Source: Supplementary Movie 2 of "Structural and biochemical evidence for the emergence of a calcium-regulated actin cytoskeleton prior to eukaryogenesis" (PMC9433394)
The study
The authors make two-domain gelsolin-like proteins (2DGels) from Asgard archaea and test, with purified actin and in a human cell line, whether they act on eukaryotic actin and whether calcium matters. MKD1-2DGel comes from the cultivated Lokiarchaeum MK-D1.

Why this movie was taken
It lets single filaments be watched directly, alongside bulk assays. There are no cells: purified skeletal muscle actin (0.6 µM, 12% Alexa488-labelled) was polymerised for 10-20 min, then 10 µM MKD1-2DGel was added. TIRF microscopy shows labelled actin near the glass as white on black; MKD1-2DGel is not described as labelled. Two panels, labelled in the frames: left, 1 mM EGTA (binds calcium); right, 1 mM calcium chloride. Methods give one image every 15 s; no clock or scale bar is visible in the frames seen, and it is unsure at which frame the protein was added. Supplementary Movie 3 is described as a shortened, slowed-down version of this one.

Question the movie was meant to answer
What happens to actin filaments over time with MKD1-2DGel, and does it differ between EGTA and calcium?

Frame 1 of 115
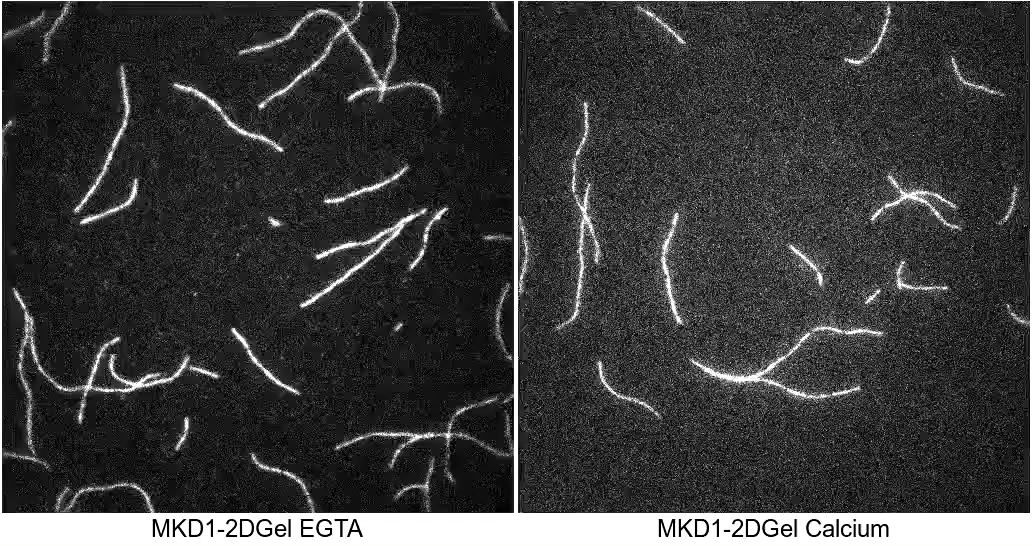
Skeletal muscle actin has assembled here into separate filaments: ATP-bound monomers nucleate slowly, then add mainly at the fast-growing barbed end. At 0.6 µM, the actin is above the barbed-end critical concentration known from other work (about 0.1 µM), so free barbed ends should elongate steadily. The roughly one in eight subunits carrying Alexa488 make each polymer visible near the glass, whereas MKD1-2DGel itself is invisible and must be read through what it does to actin.

Eukaryotic gelsolin, once calcium opens it, severs filaments and caps their barbed ends. The experiment asks whether a two-domain archaeal relative, in large molar excess over actin, can sever, cap, bundle or depolymerise filaments, and whether it needs calcium. Each outcome would differ: gaps within filaments, stalled ends, merging, or shortening from the ends.

For now both populations look intact, with long, gently curved, continuous filaments and only a few short pieces, which could be young filaments. Some filaments cross or run together, which at this stage need not mean cross-linking. The calcium field holds fewer filaments, so each panel is best compared with its own start. Nothing yet shows MKD1-2DGel activity, and the protein has possibly not been added.

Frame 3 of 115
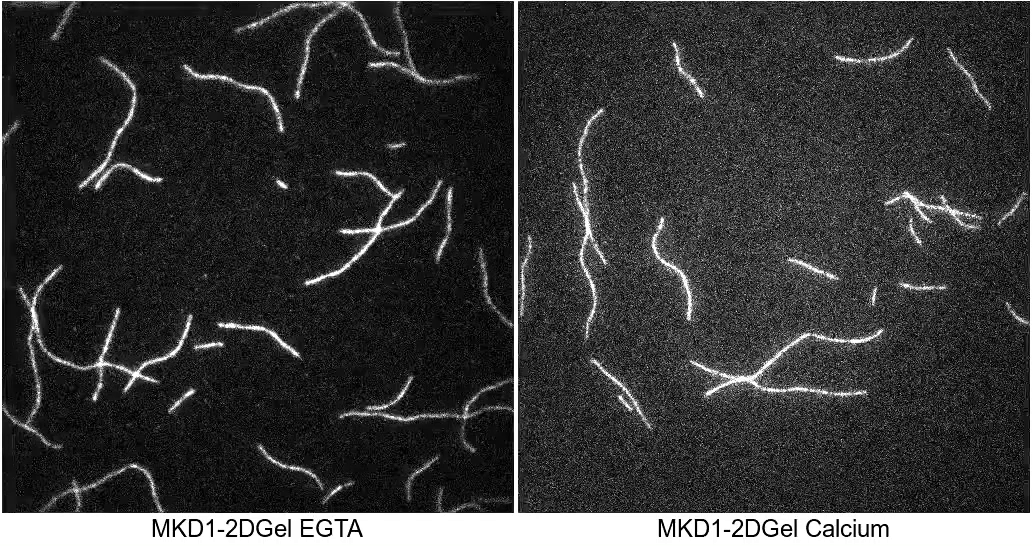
In both conditions the filaments are still mainly bending and sliding through thermal motion, held near the glass but free to move in between, with no general breakdown. Most filaments that can be followed keep their length within error. At this actin concentration, barbed ends should add only a few tenths of a micrometre in about 30 s, so growth and capping cannot yet be told apart.

Contacts between filaments are loose. A pair lying side by side along part of their length in calcium opens into a simple crossing, as does a converging pair in EGTA, which argues against stable bundling here.

In calcium, a sharply bent filament loses its short arm: the arm comes away within 15 s and is probably the piece that next lies under a crossing pair nearby. It may have broken off, or have been a separate filament only touching. The crossing pair itself shows extra ends by 30 s, possibly the first cuts by MKD1-2DGel. A short piece beside another filament probably settled from solution, since that filament did not shorten. Widespread severing is not evident in either buffer.

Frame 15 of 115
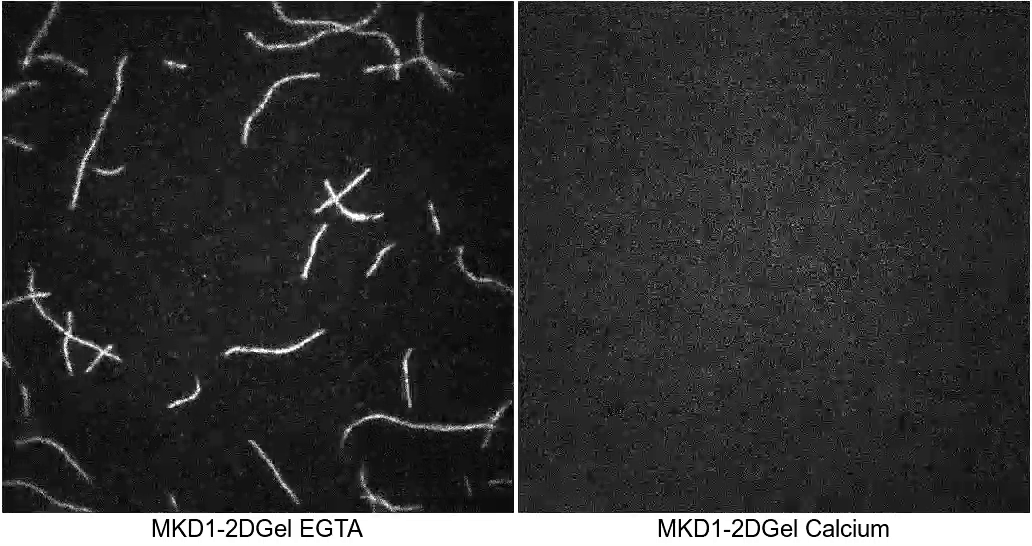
In calcium, the actin filaments are cut along their length and then lost, so MKD1-2DGel has probably been added and is severing them. Long filaments break into rows of short pieces that still trace the parent paths. Since breaks open throughout the filaments, end depolymerisation alone cannot explain this. Nearly all are fragmented within about 30 s; in the next 15 s the visible pieces roughly halve in number and in length, and by 1:45 none remain.

Fragmentation before disappearance argues against simple focus loss. The fragments may have been cut below detection, depolymerised from their many new ends, or diffused away from the glass; this movie cannot separate these. Their shortening favours continued cutting or end loss over detachment alone.

In EGTA, long filaments persist, bending and crossing. Two probably break while calcium filaments are being cut: one splits into about two-thirds and one-third, and another loses a fifth of its length as a rod of about that length appears at its tip. Weak severing or parting contacts could explain these. Visible polymer then dips by about a sixth while the filaments dim, so part of that is probably lifting or focus. Rapid, complete disassembly therefore depends on calcium, probably because it favours a severing-competent conformation.

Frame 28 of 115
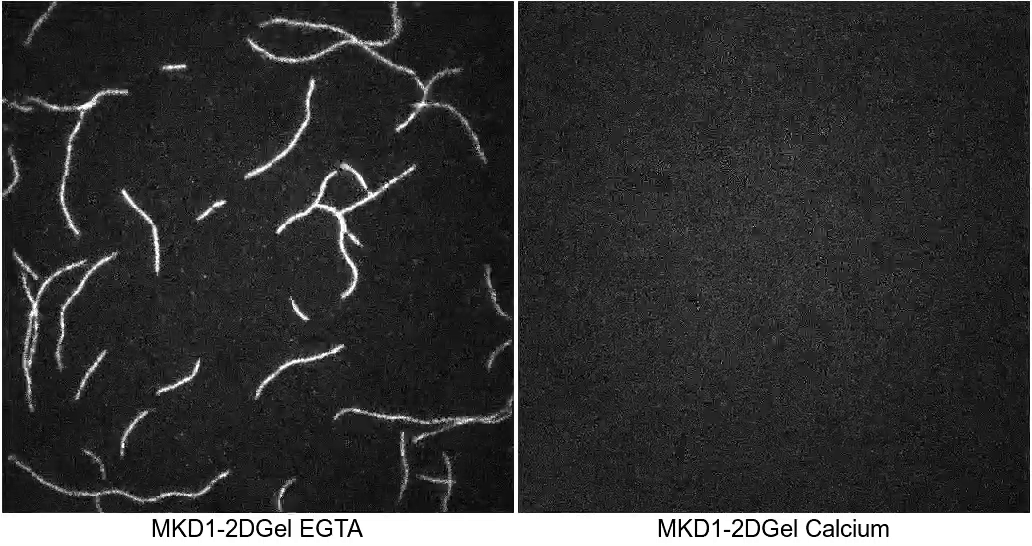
In calcium, the actin filaments do not recover: over more than two minutes none re-form or settle back near the glass. This sustained absence makes a brief focus loss unlikely and suggests that actin remains as undetectably short, probably capped fragments or as monomers bound by the excess MKD1-2DGel. The movie cannot tell which.

In EGTA, the filaments keep bending, drifting and exchanging neighbours without progressive breakage. Two that meet end to end, looking like one kinked filament, soon separate, and crossings keep rearranging, so stable cross-linking remains unsupported. A short piece near a long filament seems to triple in length within 45 s, but the filament there had been nearly as long just before, so it had mostly lifted off the glass and settled back.

After that, it keeps lengthening, as does an isolated filament below the centre, each by roughly a sixth to a fifth over about two minutes. Some ends therefore remain open and free actin remains available. Other filaments, including short rods, do not change, so MKD1-2DGel or another factor may block their barbed ends. Persistent short pieces alone are weak evidence for severing in EGTA.

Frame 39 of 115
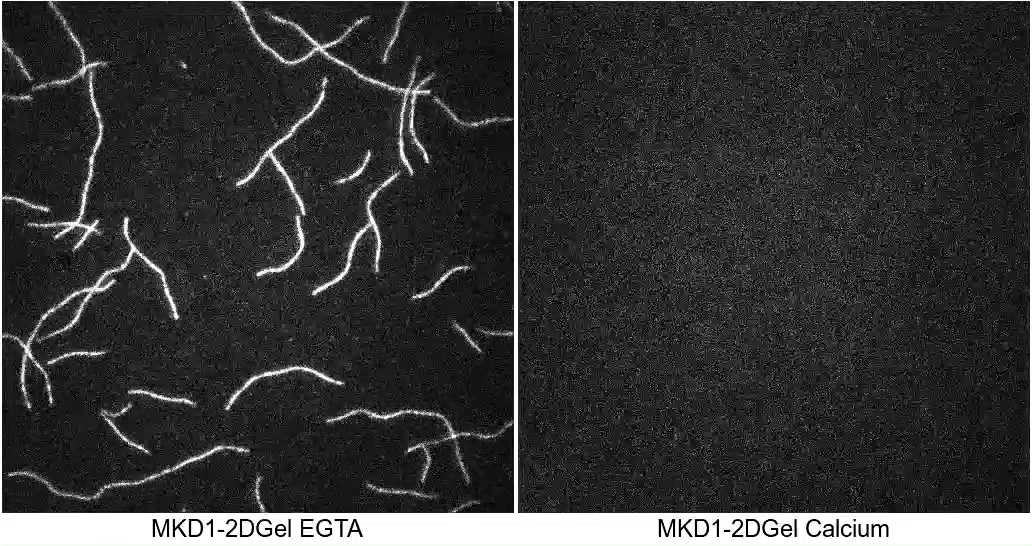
In EGTA, at least some actin filaments are growing, so MKD1-2DGel has not capped every barbed end or sequestered all the free actin. Two well-isolated filaments, the arched one in the lower centre and another left of centre, each lengthen by about an eighth over these two minutes, and by about a third since 2:15. Both grow steadily and at nearly the same pace, which fits subunit addition better than abrupt end-to-end joining or fragments landing. Without a matched actin-only control, partial inhibition remains possible.

Growth is not evident everywhere: short rods hold their length. One tiny piece looks like a speck in the last image, by tilting away from the glass or by shrinking, while another disappears, by leaving the glass or by disassembly. The Y-shaped contacts are probably touching filaments rather than branches, since no branching protein was added and one such pair meets, separates and meets again.

In calcium, no filaments return, so the severing and disassembly show no recovery while actin still polymerises in EGTA.

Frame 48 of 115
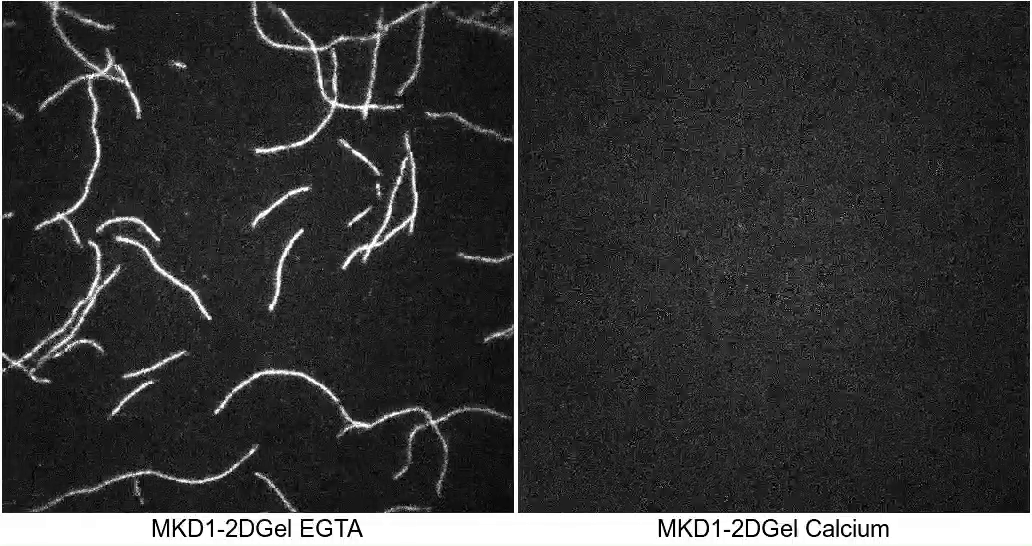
In EGTA the filaments stay intact and some keep steadily growing, while in calcium none return. The isolated arched filament lengthens by about another tenth before its far end meets a neighbour, and the one left of centre by nearly as much, continuing their earlier growth at the same pace. Nearby short filaments barely change, so elongation is uneven. Some barbed ends may be capped: depleted or sequestered actin should slow every filament alike. Without an actin-only control the cause stays open.

The central Y now comes apart: its side arm slides along the longer filament to the tip and drifts off at its original length. This supports touching rather than branching or stable cross-linking.

To its right, a sharp kink appears at a filament's end and a short piece then separates. That could be a break, perhaps rare EGTA severing or bending stress, or a short filament that had only touched it. A few other short pieces appear here, but the filaments do not fragment progressively.

The tiny speck is seen again as a short rod of unchanged length, so it had tilted away from the glass rather than depolymerised.

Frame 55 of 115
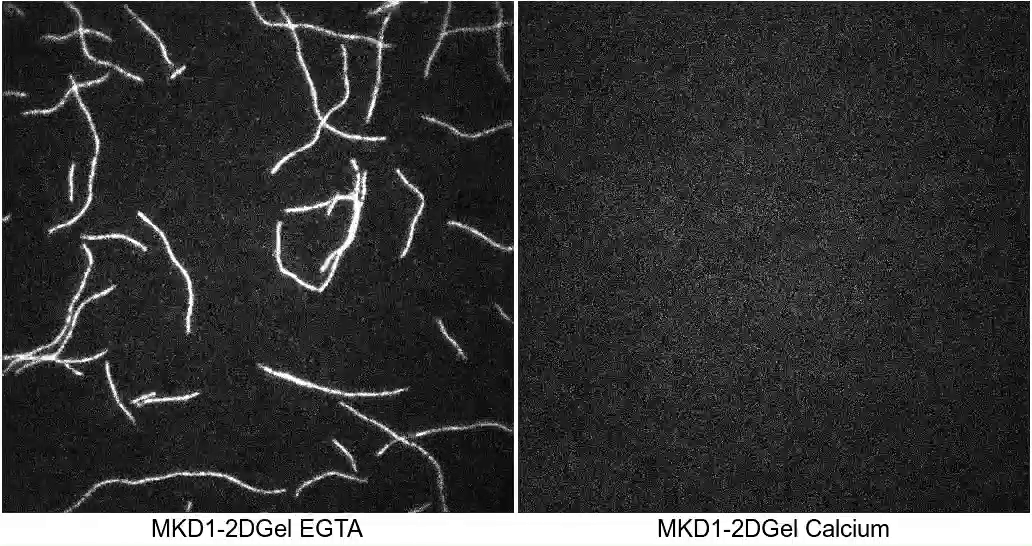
In EGTA, the actin filaments remain whole but some gather side by side, while in calcium none return. To the right of centre, several filaments slide together over about 1.25 minutes into a brighter, partly looped cluster; two isolated filaments drift in and touch it. The brightening fits overlapping filaments rather than new polymer. MKD1-2DGel might weakly link them, but chance contact, or crowding if the buffer contains methylcellulose (common in actin assays, and able to bundle filaments alone at high concentration [PMC2443286]), would do the same.

Elsewhere contacts are short-lived: the pair left of centre crosses and parts, and two short filaments below touch end to end and separate, unbroken. This favours loose association, though the cluster leaves bundling less firmly excluded.

The arched filament frees itself from its neighbour and gains only about a twentieth, with a short piece probably lying along it. The isolated filament left of centre gains about a tenth, at its earlier pace, so its growing end is still open. Tiny pieces come and go, but no long filament visibly fragments, so any severing in EGTA is rare.

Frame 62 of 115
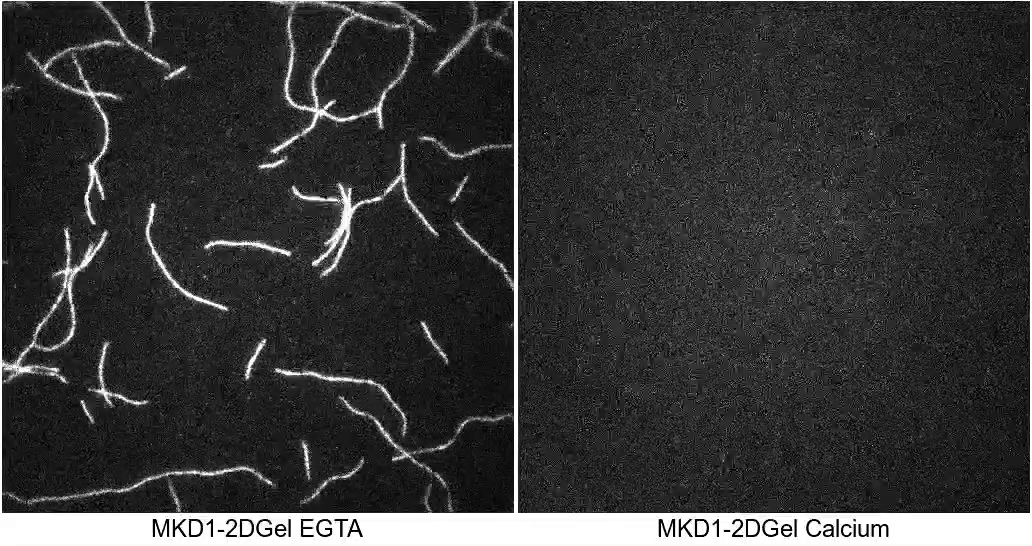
In EGTA, the filament cluster partly comes apart, which weakens the case for stable bundling by MKD1-2DGel. The filament forming its looped side straightens and drifts free, then keeps its length. The remaining filaments splay into open crossings, then gather side by side again while a neighbour touches them. This reversible contact fits chance encounters, crowding or at most very weak linking.

The arched filament's bright end also resolves: a short piece slides off and separates, confirming that it was lying alongside. The parent filament remains long and continuous, so this need not be a cut.

The arched filament and the isolated one left of centre each lengthen by only about a twentieth over this 1.25 minutes. For the isolated one this is the pace held since about 2 minutes, so it shows no sign of running out of actin. The freed cluster filament, by contrast, does not grow at all. Such all-or-none behaviour suggests that some barbed ends are blocked while others stay open.

In calcium, still no filaments return, so the disassembled state persists.

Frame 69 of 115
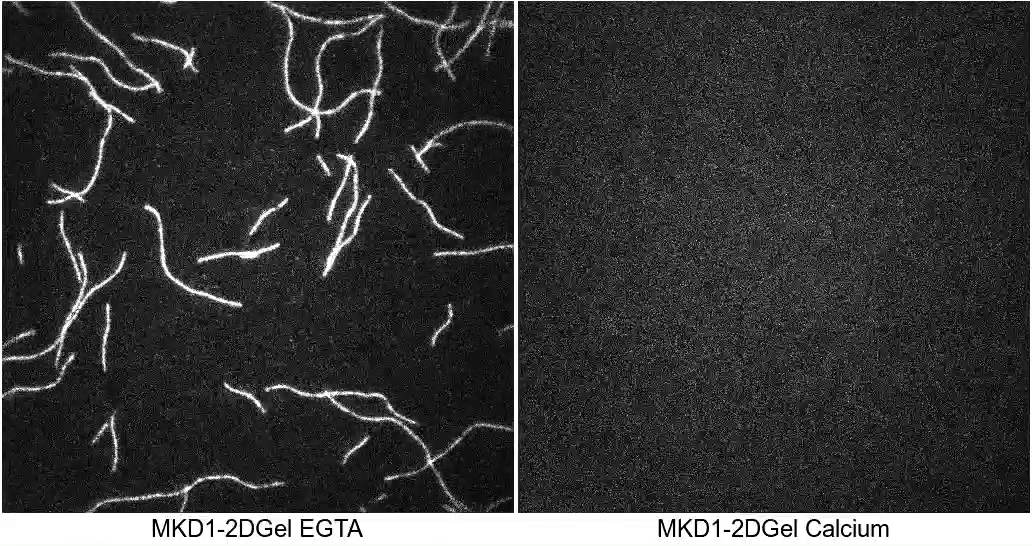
In EGTA, the filaments keep meeting and parting without joining, branching or breaking up. A short filament leaves the cluster right of centre, touches the end of the central filament to form a sharp corner, then separates at its original length. The central filament also briefly meets the tip of the long curved one to its left, and both come away intact. The corner was therefore contact, neither a severing kink nor lasting end-to-end annealing.

A smaller piece stays against the central filament for about a minute, shifting from its end to lie along it. Such lingering fits crowding or a weak attraction, and two or three cluster filaments likewise keep realigning, so weak linking by MKD1-2DGel remains possible.

The curved filament gains about 7% in length, still at its steady earlier pace, while the central one does not grow and the arched one levels off. Free actin is therefore still available, and each filament's own end seems to decide whether it grows.

In calcium, still no filaments reappear, more than 10 minutes after they vanished.

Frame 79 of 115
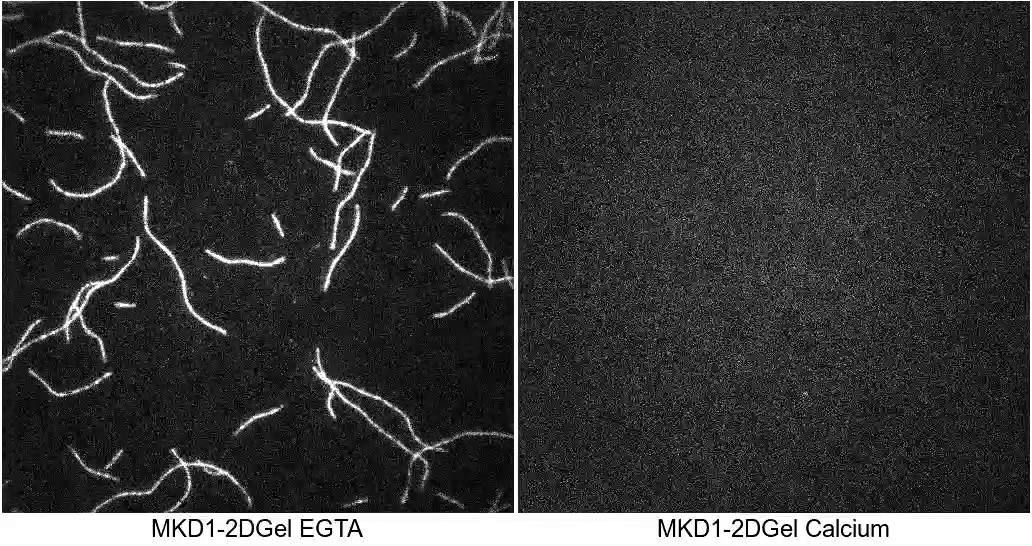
In EGTA, the actin filaments keep swapping neighbours with no progressive cutting, and growth stays uneven. Over 1.75 minutes the long filament left of centre gains about 8%, keeping the pace that has now doubled its length since 2 minutes, whereas the central filament gains nothing. A general shortage of free actin would slow both, so a blocked barbed end on the central filament is likelier, with or without MKD1-2DGel.

The piece lying along the central filament slips off within about 30 s, and another small rod rides on a short filament's tip before leaving it. The cluster zips into one bright strand, then splays open within about a minute, so any attraction is weak and reversible.

More short rods are near the glass than before. Rare severing could produce them, but no parent visibly breaks, so arrival from solution is at least as likely.

In calcium, still no filaments return, 12 minutes after they vanished.

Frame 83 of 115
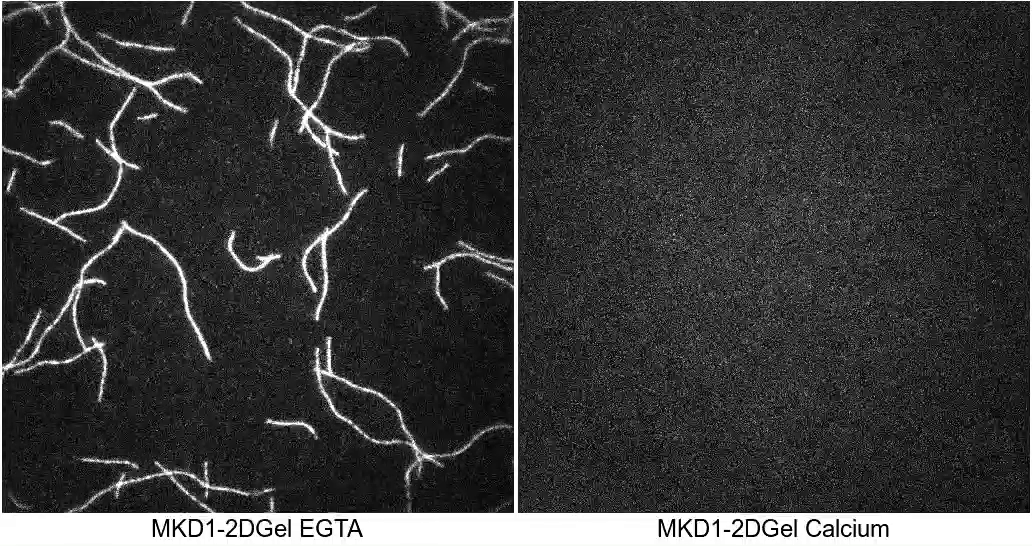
In EGTA, thermal motion keeps bending and rearranging the actin filaments, with no clear net growth or cutting over these 45 s. A short central filament goes from nearly straight to a tight hook in about 30 s, with its traced length unchanged, and a drifting rod ends up against its tip. It therefore survives marked bending unbroken, so MKD1-2DGel without calcium does not readily sever even a strongly curved filament.

Contacts remain temporary. The sharp corner in the cluster right of centre opens: its lower arm slides off and separates at about its former length. It was probably two filaments touching, although breakage at the kink cannot be excluded. The loop in the lower cluster narrows as its filaments converge, then reopens. The long filament left of centre touches a neighbour end to end, making a new inverted V; whether they anneal is not yet clear.

In calcium, still no filaments return.

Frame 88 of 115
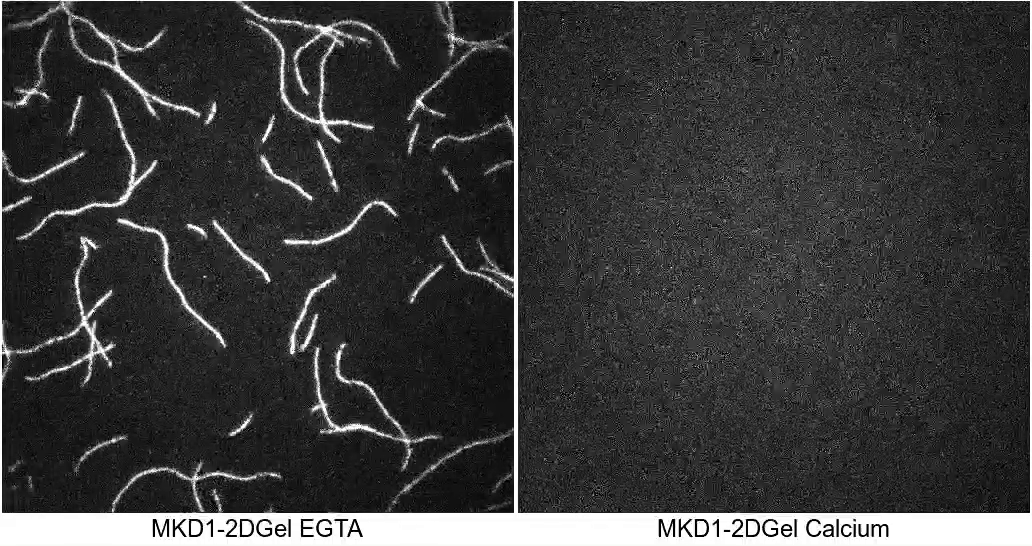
In EGTA, the actin filaments shed several recent contacts over about 45 s and emerge intact, so neither lasting cross-linking nor cutting is evident. The inverted V left of centre opens within about 15 s, which answers the question left last time: its two filaments had touched end to end, not annealed. The longer one then flexes through S and J shapes, and gains about 3%, at the edge of tracing error but in line with its steady growth.

The tightly hooked short filament also springs straight, keeping its length, while the rod at its tip slides off. This elastic recovery shows that a sharp bend can relax without MKD1-2DGel cutting it when calcium is absent, at least in this one filament.

In the upper left, a rod crossing a filament detaches, then touches it again. The cluster right of centre splays into separate filaments and rods, so some of the extra short pieces were probably already there, hidden by overlap. Rare severing remains possible.

In calcium, still no filaments return, 13.5 minutes after they vanished.

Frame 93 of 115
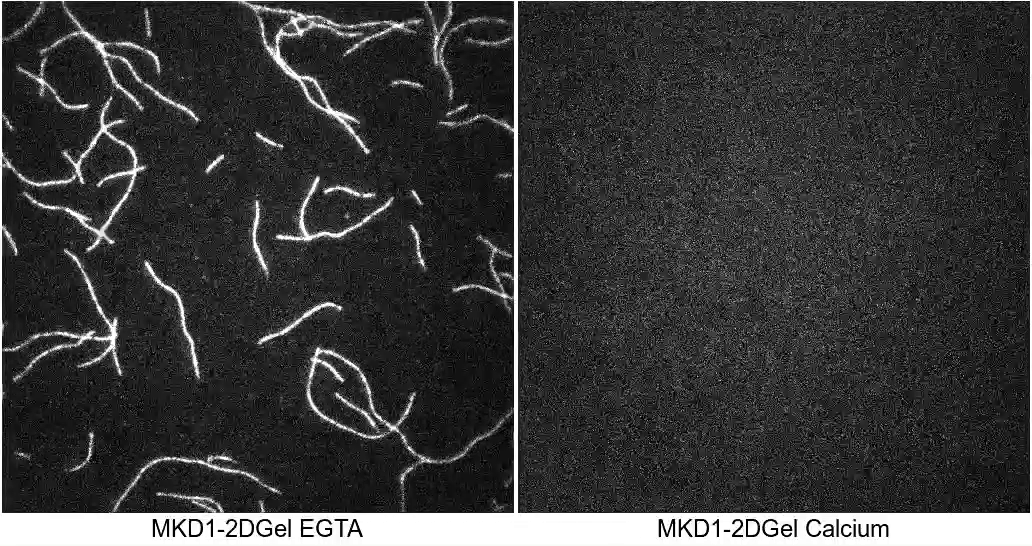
In EGTA, one actin filament probably breaks, the clearest candidate for a cut so far without calcium. The long isolated filament left of centre holds its length for the first 15 s, then within one imaging step loses a little over a quarter. A piece of about the missing length appears next to its shortened upper end, against a neighbouring filament. That matches breakage better than subunit loss, although the end lifting off the glass as a short filament lands could mimic it. This filament had reached its full length by steady growth, with no jump that would suggest two pieces had joined, which favours a true break. It lies near the earlier sharp bend, so bending may sometimes matter. Rare MKD1-2DGel severing, mechanical stress or light damage could each explain it.

Other contacts remain reversible: the central filament briefly forms a bowl with a shorter one, which then separates intact. The looped filaments right of centre still rearrange, consistent with at most weak attraction.

In calcium, still no filaments return.

